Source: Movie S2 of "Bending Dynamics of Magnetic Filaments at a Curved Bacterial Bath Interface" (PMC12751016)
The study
The authors let superparamagnetic beads (3.9 µm diameter) settle on the curved lower liquid-air surface of a hanging droplet, where an external magnetic field assembles them into semiflexible chains. They compare how chains bend under the sideways pull of gravity along the sloping surface in a passive bath (water) and in an active bath of motile E. coli (wild-type strain RP437, in motility buffer).

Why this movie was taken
It is the active-bath example, the counterpart of a passive-bath movie. It is a single greyscale view from an inverted microscope (20X objective), with no fluorescent marker. The beads are dark with bright centres; the surrounding fluid contains the bacteria at high concentration. The chain appears to have 17 beads, matching the paper's active-bath figure (droplet radius of curvature 11.4 mm, field along the chain, slope perpendicular to it). The field strength and frame interval for this movie are not stated; there is no scale bar or clock, but bead diameter gives the scale.

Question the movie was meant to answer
How do the shape and position of a magnetic chain on a sloping interface behave over time in a bath of swimming bacteria?

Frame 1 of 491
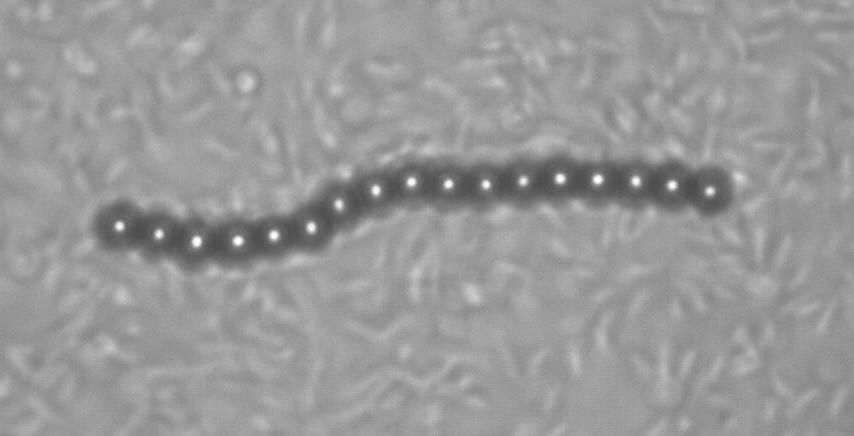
The cells here are motile E. coli, and the chain of magnetic beads reports the forces they exert. Each RP437 cell is normally driven by a bundle of rotating flagella, too thin to see here, running and then tumbling into a new direction. Swimming cells push fluid backward and forward along their axis and also collide with objects, so a dense population gives a bead random kicks that persist longer and are stronger than thermal ones. Opposing them, the field-induced attraction between beads holds the chain together and resists bending, while gravity pulls it sideways down the sloping liquid-air surface. The experiment asks how the bacteria alter that bending and drift.

At the start, all 17 beads remain joined in a chain about 60 µm long, but it is already bent into a shallow S: about six beads at one end are displaced by roughly 5 µm from the rest, with the sharpest bend between them. A smooth sideways load would be expected to give a one-sided arc, so this shape probably reflects uneven bacterial pushing, although an irregularity from assembly could also explain it. Rod-shaped cells a few micrometres long crowd both sides in mixed orientations, some right against the beads. One frame cannot show their swimming.

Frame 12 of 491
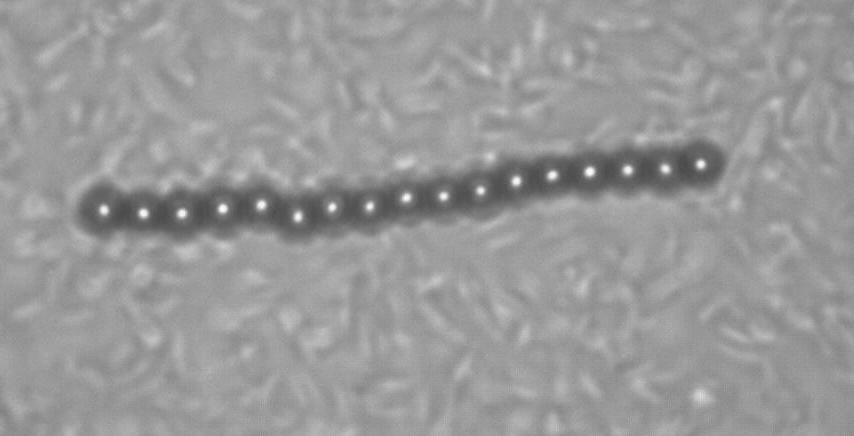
The chain is not holding a fixed bend: it first folds sharply at one bead and then largely straightens, while all 17 beads stay joined. In the first five frames beads 6–7 move about 1.5 µm sideways while beads 1–4 move 1–2 µm the opposite way. The bend at bead 6 therefore sharpens from about 28° to 60° by frame 6, with that bead about 4 µm off the line joining the ends. Magnetic attraction would be expected to open such a corner, and gravity cannot push neighbours both ways, so uneven pushes or flow from swimming cells probably drive the fold. A bacterium wedged there or a locally weaker contact could explain why it happens at bead 6.

From frame 6 the corner relaxes, as magnetic restoring forces would produce: beads 5–6 move about 2.5 µm back, leaving bead 6 protruding by about 1 µm. The far end has meanwhile swung nearly 3 µm. The relaxation weakens the idea that the initial S was a permanent assembly defect. The surrounding bacteria are rearranged almost completely within about two frames, consistent with swimming, so individual cells cannot be followed.

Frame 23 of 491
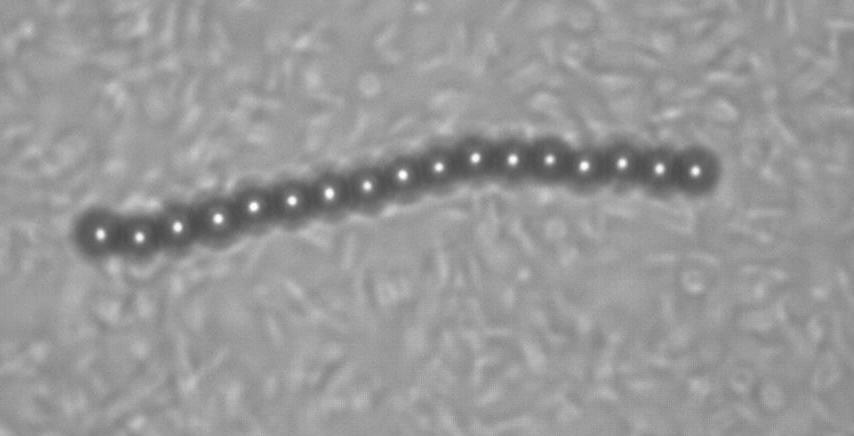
The chain is being bent again rather than going on straightening, which points to forces from the bath that vary along its length. Beads 8–12 bow about 2–3.5 µm to one side while the first two move about 2.5 µm the other way and the far end changes little, turning the weak S into a lopsided arc peaking near bead 11, about 3.7 µm off the line joining the ends. Magnetic attraction alone would be expected to flatten such a bend, and gravity cannot directly push segments both ways. Collisions and flows from swimming bacteria probably contribute, with gravity possibly favouring one bow direction.

The sixth bead falls into line early, making a lasting weak contact there less likely. The sharpest dip then shifts from beads 3–4 to bead 2, and the crest from bead 12 to bead 11, so bending moves along the intact 17-bead chain. Cells beside it keep changing arrangement, but no particular push can be assigned to one bacterium.

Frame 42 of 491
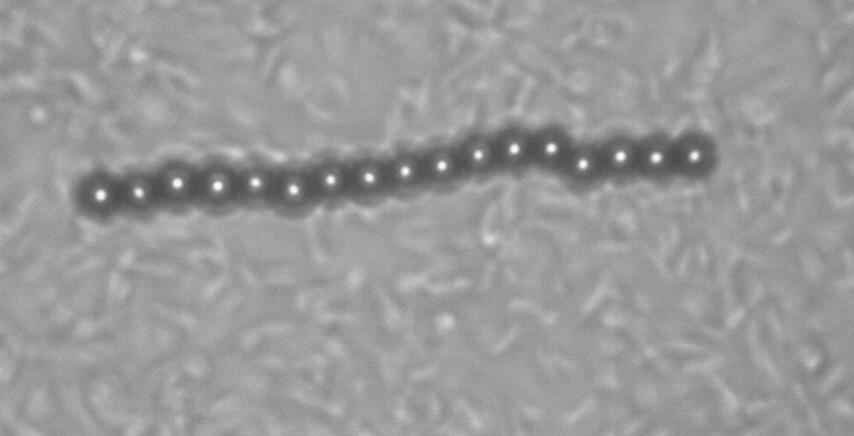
The chain flattens again. Its arc shrinks from about 3.7 µm to 1.8 µm, then gives way to a weak S by frame 33. Most of this comes from the first beads swinging 4–5 µm sideways, while beads 9–11 end near where they began and the far end moves 1.6 µm. Magnetic realignment probably drives this, since gravity alone would not pivot the chain so unevenly, though pushing by swimming cells may add to it. The swing stalls around frames 33–36.

Straightening stays incomplete: all 17 beads remain joined, but bead 14 lags as bead 13 moves out, leaving a step of about 1.7 µm, and bead 6 again sits almost 1 µm off its neighbours. This recurrence revives the idea of uneven contacts there, which the last note discounted, although local bacterial pushes remain possible. The whole chain also shifts about 2.5 µm lengthwise and returns. The bacteria on one side do not follow and those on the other follow only partly, so the chain really moves through the bath, probably pushed by cells or flow close to it.

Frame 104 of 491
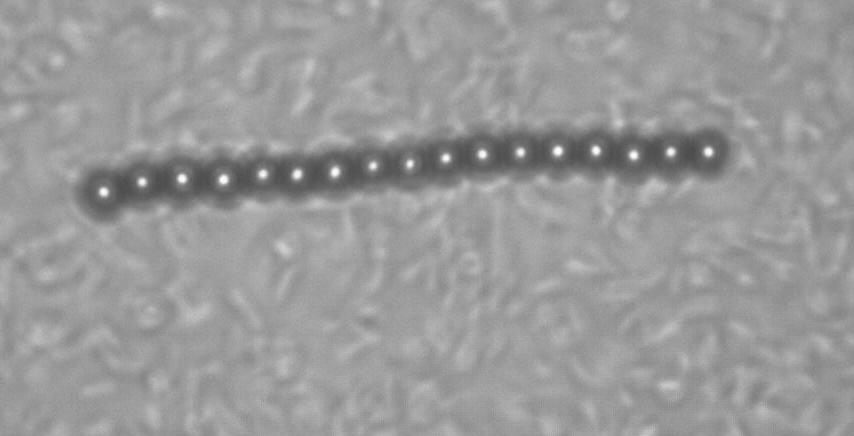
The bath keeps bending the chain, but the magnetic forces keep recovering it, so the shape fluctuates around a nearly straight state. Beads 1–4 sag about 1.7 µm by frame 63, beads 11–13 crest 2 µm the opposite way at frame 73, and by frame 104 only a smooth one-sided arc of about 1.2 µm remains. Uneven bacterial collisions and flows probably drive these reversals; gravity could favour the final arc, but one shallow arc cannot establish that.

Sharp offsets appear between beads 4 and 5, 13 and 14, then 6 and 7, and each heals. The 13–14 step vanishes, returns at 1.7 µm and vanishes again, so it may be a preferred bending site but not a permanent break.

The chain also tilts about 2.5° one way by frame 58, swings back nearly 5° by frame 86, then returns, and it moves about 4.5 µm lengthwise by frame 66 before returning within some 12 frames. The bacteria on either side do not make these lengthwise moves, so the chain slides along its own axis through the bath. Its net sideways displacement is small, so no steady downslope slide shows here.

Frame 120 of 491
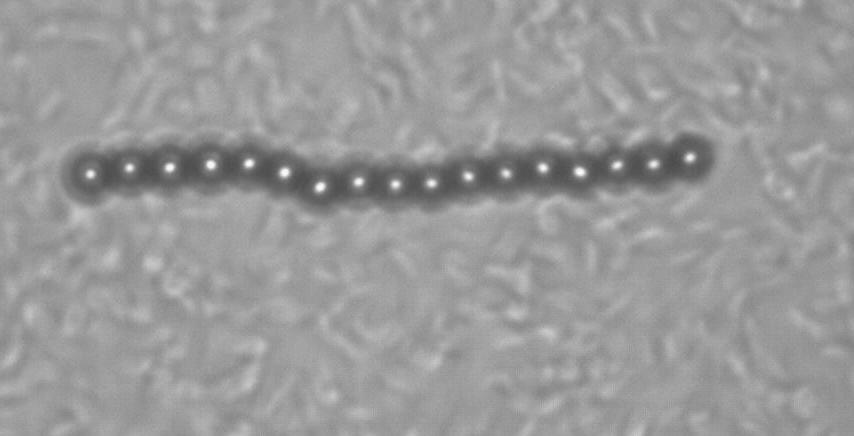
The bath drives the chain's deepest local bend so far, and magnetic alignment then only partly recovers it. A shallow dip at bead 6 by frame 107 moves to bead 7 and deepens to a V by frame 113, about 4.7 µm off the line joining the ends and bent by about 55°, nearly as sharp as the corner at bead 6 in frame 6. Between frames 109 and 112 bead 7 moves nearly 2 µm while bead 5 and both ends move the opposite way. So localized a bend suggests a concentrated push from nearby swimming cells or their flow, although no responsible cell can be identified. The bacteria-free chain in the companion passive movie bends by at most about 41° at any bead, which supports this if the field is similar. Repeated bending around beads 6–7 also strengthens the case for an easily bent contact there.

All 17 beads stay joined. From frame 114 the V relaxes as beads 5–7 move about 2 µm one way and the longer arm swings 2–3 µm to meet them, more than halving the deflection to about 2 µm. The 2.4 µm step between beads 5 and 7 persists, and the dip broadens across beads 7–10. This sag is opposite to frame 104's arc, weakening the suggestion that gravity set that arc's direction.

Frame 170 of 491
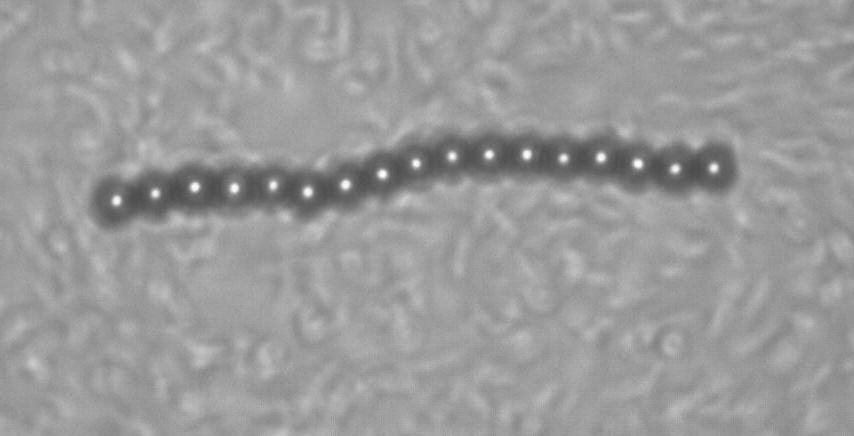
The bath drives the chain from a sag through nearly straight into an arc bowed the opposite way. The sag deepens from about 2 to over 3 µm, its lowest point moving from bead 7 to bead 9 by frame 128 and holding there through frame 137. It halves by frame 145, and by frame 162 beads 9–14 crest about 2 µm on the other side, reaching 2.7 µm near bead 10 at frame 170. Magnetic forces could drive the straightening, but at this scale drag suppresses inertial overshoot, so a new push, probably from swimming cells or their flow, is needed to carry the chain past straight. A steady gravitational load alone would not explain the reversal.

The chain also rotates about 5° between frames 153 and 170, yet its mean sideways position ends almost unchanged, so no sustained slide appears. Bead 6 stays a small notch throughout the reversal, strengthening the idea of an irregular contact there. All 17 beads remain joined.

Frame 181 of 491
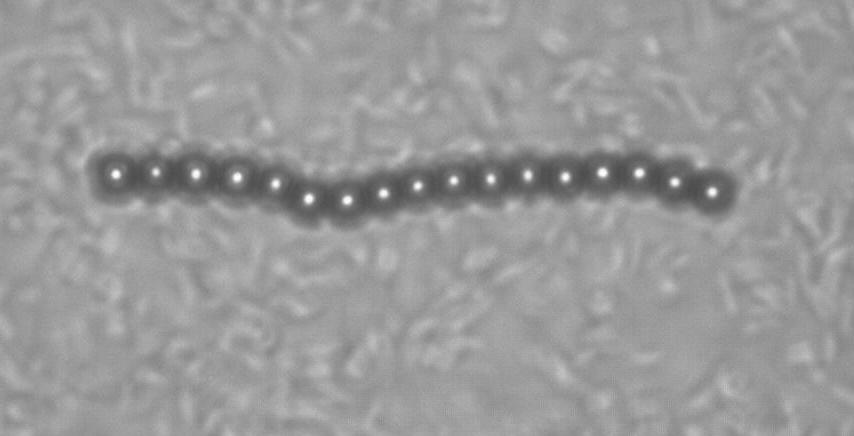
The bath bends the chain's two arms in opposite directions, turning the arc into an S. The crest near beads 10–11 flattens steadily as those beads move about 2.5 µm sideways. The first bead swings 2.8 µm the other way in two bursts, before frame 174 and after frame 177, and the far end bends over mainly after frame 175. By frame 181, beads 6–7 dip 2.1 µm on one side of the end-to-end line and beads 14–15 crest 1.7 µm on the other. Magnetic realignment could flatten the old crest, but the new dip and bent end probably need uneven pushes or flows from swimming cells.

A 1.5 µm step between beads 8 and 9 largely heals by frame 179, while bending sharpens at bead 6 and then spreads to bead 7. This favours an easily bent contact near bead 6. The chain also undoes its earlier 5° rotation and shifts sideways by only about 1 µm on average, too little to establish downslope sliding.

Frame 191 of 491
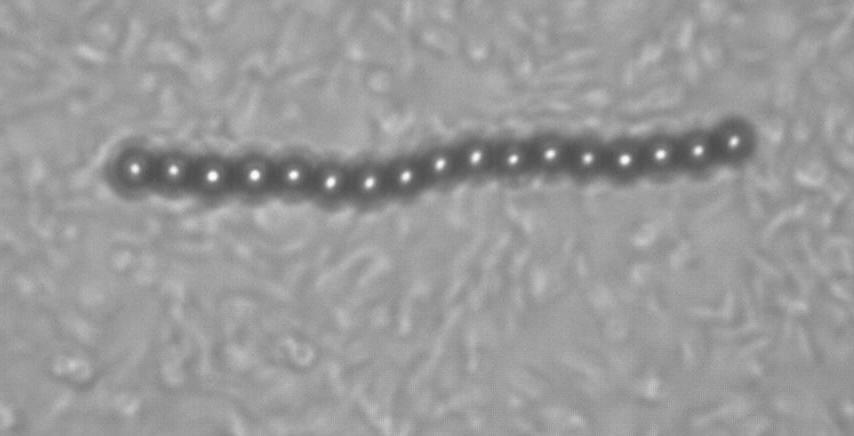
The bath reverses the bend at the chain's far end, so the S becomes a two-dipped sag. Bead 17 swings 5.3 µm sideways, first straightening the end by frame 183, then pausing briefly and moving on past straight until it hooks the opposite way. Magnetic alignment could drive the straightening, but with inertia negligible at this scale, the continued swing probably needs a sustained push or flow from swimming cells. No responsible cell can be picked out.

The dip at bead 7 deepens to about 2.8 µm by frame 188, mainly because the arms move. In the last two frames the step between beads 5 and 6 shrinks to under 1 µm, while the steepest slope settles between beads 8 and 9. Bending therefore also shifts away from the supposed weak contact near bead 6.

All 17 beads stay joined. The chain moves about 2 µm lengthwise and 1.7 µm sideways on average, but with bead 1 shifting only 0.5 µm, this is mostly pivoting and bending rather than uniform downslope sliding.

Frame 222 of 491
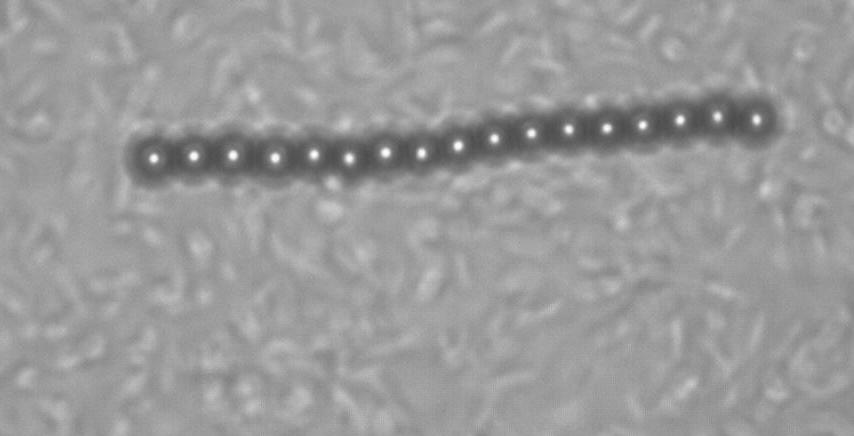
The chain briefly opens at its far end, and magnetic attraction re-forms the contact. From frame 211 bead 17 moves outward while bead 16 stays almost still, the last two beads stand about 1.1 µm farther apart than usual at frame 213, and normal spacing returns by frame 215. A pale, cell-sized body lies in the notch between them as the gap opens, so a swimming cell may have wedged or tugged it loose. The cause stays uncertain, because the bacteria-free chain in the companion passive movie also opens gaps of up to about 1 µm.

Bending reverses twice. The 2 µm dip at bead 6 (frame 196) is nearly gone by frame 201, then an opposite arc peaks at bead 7, moves to bead 9 (about 2.6 µm), and decays to a shallow sag of 1.3 µm near bead 6 by frame 222. Swings of the first bead, about 2 µm one way and then 3 µm back, account for much of this.

The chain's mean position meanwhile shifts about 2.4 µm sideways, and every bead ends displaced the same way. The bacteria on both sides drift only about 0.6 µm that way, so most of this is the chain moving through the bath; sliding could do it, as could cells pushing it.

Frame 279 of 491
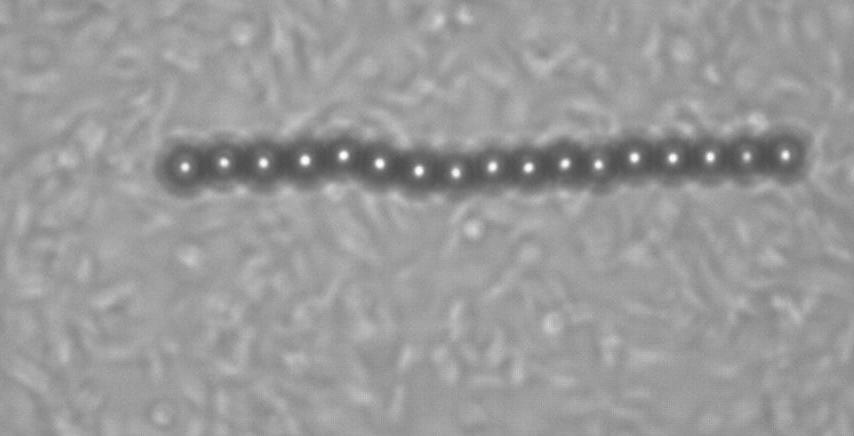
The chain keeps reversing its bends while all 17 beads stay joined. Nearly straight at frame 231, it sags 1.9 µm near bead 8 by frame 241, then bows about 1.4 µm the opposite way by frame 251, a whole-chain reversal that probably needs pushes or flow from swimming cells. Bead 13 then switches from a 1.3 µm dip to a similar crest between frames 260 and 269. By frame 279 the longer arm is almost straight, but beads 5–8 form a kink with a 1.8 µm drop between beads 5 and 7. Single-bead steps of this size also come and go in the bacteria-free passive movie, so they need not record a bacterial push. Bends recurring at 13–14 and 5–7 support easily bent contacts there.

The chain also loses about 3° of tilt after frame 260, mostly through a 3 µm swing of its far end, as magnetic realignment could produce. From frame 231 its mean position moves sideways by about 3 µm, back against its earlier drift. Gravity has a fixed direction, so it cannot have driven both. The bacteria on both sides drift about 1.2 µm the same way, so a shared flow probably carries part of it, unless the view crept. An abrupt lengthwise shift of nearly 3 µm before frame 269 is not followed by the bacteria on one side, so the chain itself moves.

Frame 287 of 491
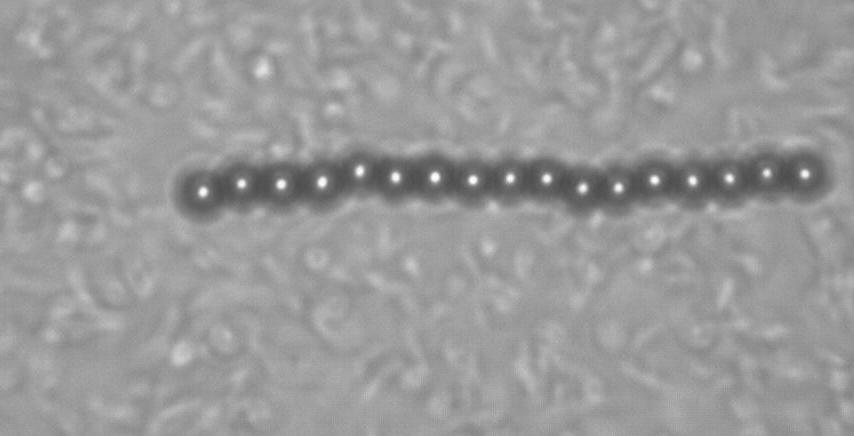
The chain's bend moves along it rather than simply relaxing, while all 17 beads stay joined. The kink at beads 5–7 flattens, its drop falling from 1.8 to about 0.4 µm by frame 283, because beads 1–5 move sideways while beads 7–8 stay nearly still. Magnetic realignment could drive that levelling, but bead 4 meanwhile falls about 1.6 µm out of line with bead 5. This step then shrinks to 1.1 µm. Between frames 284 and 286, beads 11–13 drop about 1 µm, opening a step of about 1.4 µm at beads 10–11 while a smaller opposite step stays at 12–13. New offsets at several contacts weaken the idea that weak contacts alone choose where the chain bends. Uneven pushes from swimming cells could make them, although steps this size also form without bacteria in the passive movie.

By frame 287 the chain is a shallow S, cresting 1.7 µm at bead 5. Every bead ends displaced the same way, by 0.6–2.6 µm, averaging about 1.9 µm. The bacteria on both sides drift 0.7–1 µm that way, so shared flow may supply part of it and gravity-driven sliding part of the rest. The chain also shifts 2 µm lengthwise while the bacteria on one side drift the other way, so this is not just a movement of the view.

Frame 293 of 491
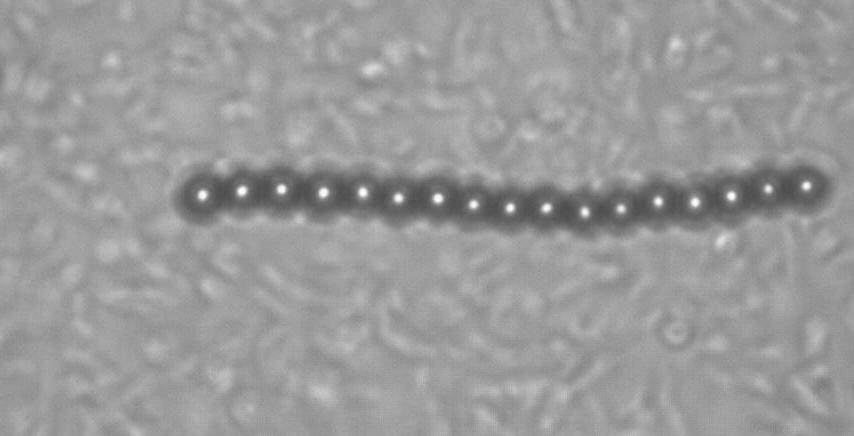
The chain's middle moves sideways faster than its ends, turning the shallow S into a lopsided sag. Beads 5–14 move 2–3 µm the same way while bead 1 moves only 0.3 µm and bead 17 about 1.3 µm, so by frame 293 the chain dips about 2.3 µm near bead 11. This one-sided arc is the shape gravity would favour, and such unequal motion cannot be just a shift of the view. The bacteria on both sides also drift slightly the same way, by less than 1 µm, so a local flow or bacterial pushing remains an alternative.

A smooth load does not explain how the bend forms, however. Bead 9 leads from frame 288, leaving bead 10 protruding until it drops about 1 µm between frames 290 and 291 and rejoins the line, probably drawn in by magnetic attraction. A pale, cell-sized body lies against beads 8–9 on the side they move away from, so a cell may have pushed them. Bodies crowd the whole chain, however, and similar steps form without bacteria in the passive movie. The steps at beads 4–5 and 10–11 largely heal as the sag grows, so neighbouring beads realign locally even while the chain bends overall. All 17 stay joined.

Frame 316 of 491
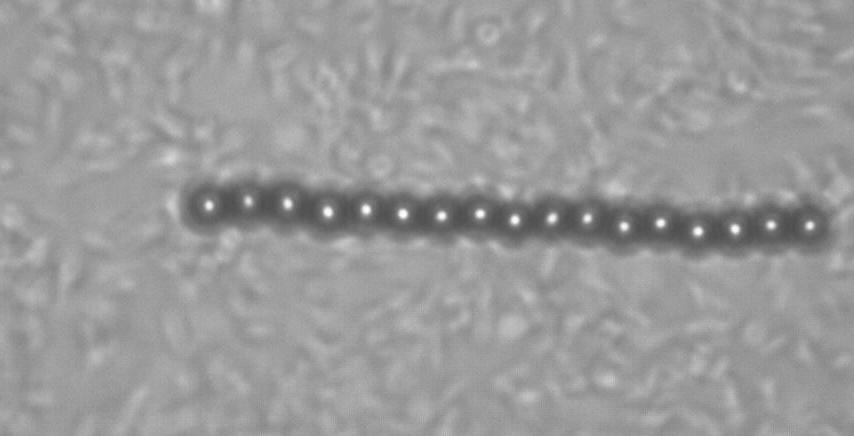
The bath does not let the sag settle. As the sag decays, the chain passes through an S to an opposite bow, then ends nearly straight. By frame 297 bead 7 has moved about 1.4 µm while bead 5 barely moves, re-forming the kink at beads 5–7 and again favouring an easily bent region there. The far end then swings sideways, about 4 µm in total by frame 308, and stalls. Magnetic realignment could flatten the old sag, but the new crest of nearly 2 µm at bead 5 probably needs uneven pushes or flow from swimming cells. It relaxes by frame 316, leaving a 1 µm dip at bead 14 and a returning step at 13–14.

All 17 beads stay joined and end displaced the same way. The mean sideways shift is about 2 µm, with little lengthwise motion. The bacteria on both sides drift 1.3–1.9 µm the same way, so most of this displacement is shared with the surrounding bath and probably reflects flow, or slow movement of the view, rather than the chain sliding through the fluid. Losing the sag during this drift also weakens gravity as its main cause.

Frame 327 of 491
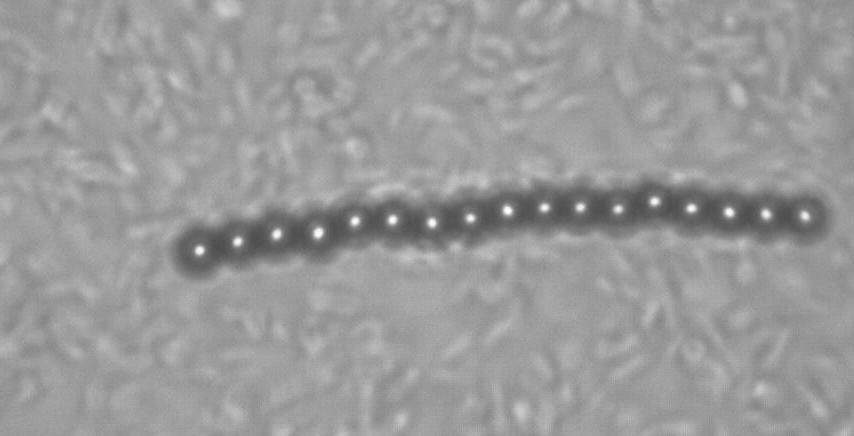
The bath pivots and bends the chain past its nearly straight state, building an arc opposite to frame 293's sag. Bead 1 swings 4.7 µm one way, moving throughout, while beads 9–17 end 1–2.4 µm the other way, with the far end joining mainly after frame 321. Magnetic realignment could remove the starting tilt, but the chain turns about 5° in all, and a bow grows from 1.6 µm at bead 10 in frame 320 to 2.5 µm across beads 9–13. Sustained, uneven pushing or flow from swimming cells is probably needed.

The bend begins as a sharp corner at bead 4, which opens as beads 1–3 swing into line with it. The step at beads 11–12 also heals, leaving a smaller notch at bead 12, so neighbours keep realigning while the whole chain curves. All 17 beads stay joined. Mean sideways position changes only about 0.2 µm, so the earlier drift has paused, weakening its reading as continuous downslope sliding.

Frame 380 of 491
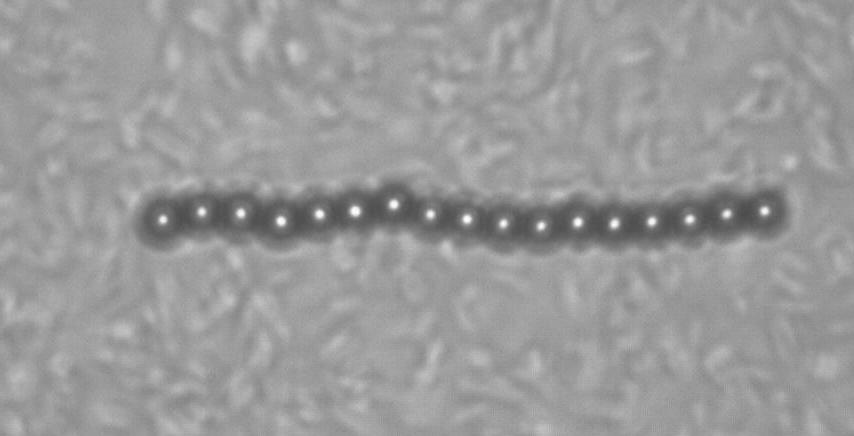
The bath keeps reshaping the chain without carrying it down the slope. The arc shrinks to under 1 µm by frame 345, as magnetic realignment could produce, but returns to about 2.1 µm near bead 11 at frame 353, so the bath must push again. By frame 371 the crest has moved to beads 5–6, with a drop to bead 10. Bead 1 then swings almost 4 µm while the far end moves about 1 µm the opposite way, cutting the tilt from roughly 5° to 1° by frame 380. The field probably drives this pivot, perhaps helped by swimming cells. An S remains, with a crest at bead 7 and a sag near bead 11, each about 1.2 µm.

Bead 4 repeatedly forms a notch, and its centre stays about 10% farther than usual from bead 3's. Both beads have slightly broader dark outlines than most, so they are probably just larger, a built-in irregularity. All 17 beads stay joined. Mean sideways position stays within about 0.5 µm, further weakening continuous sliding. The net 4 µm lengthwise shift is not shared by the bacteria on either side, so the chain moves through the bath rather than with the view.

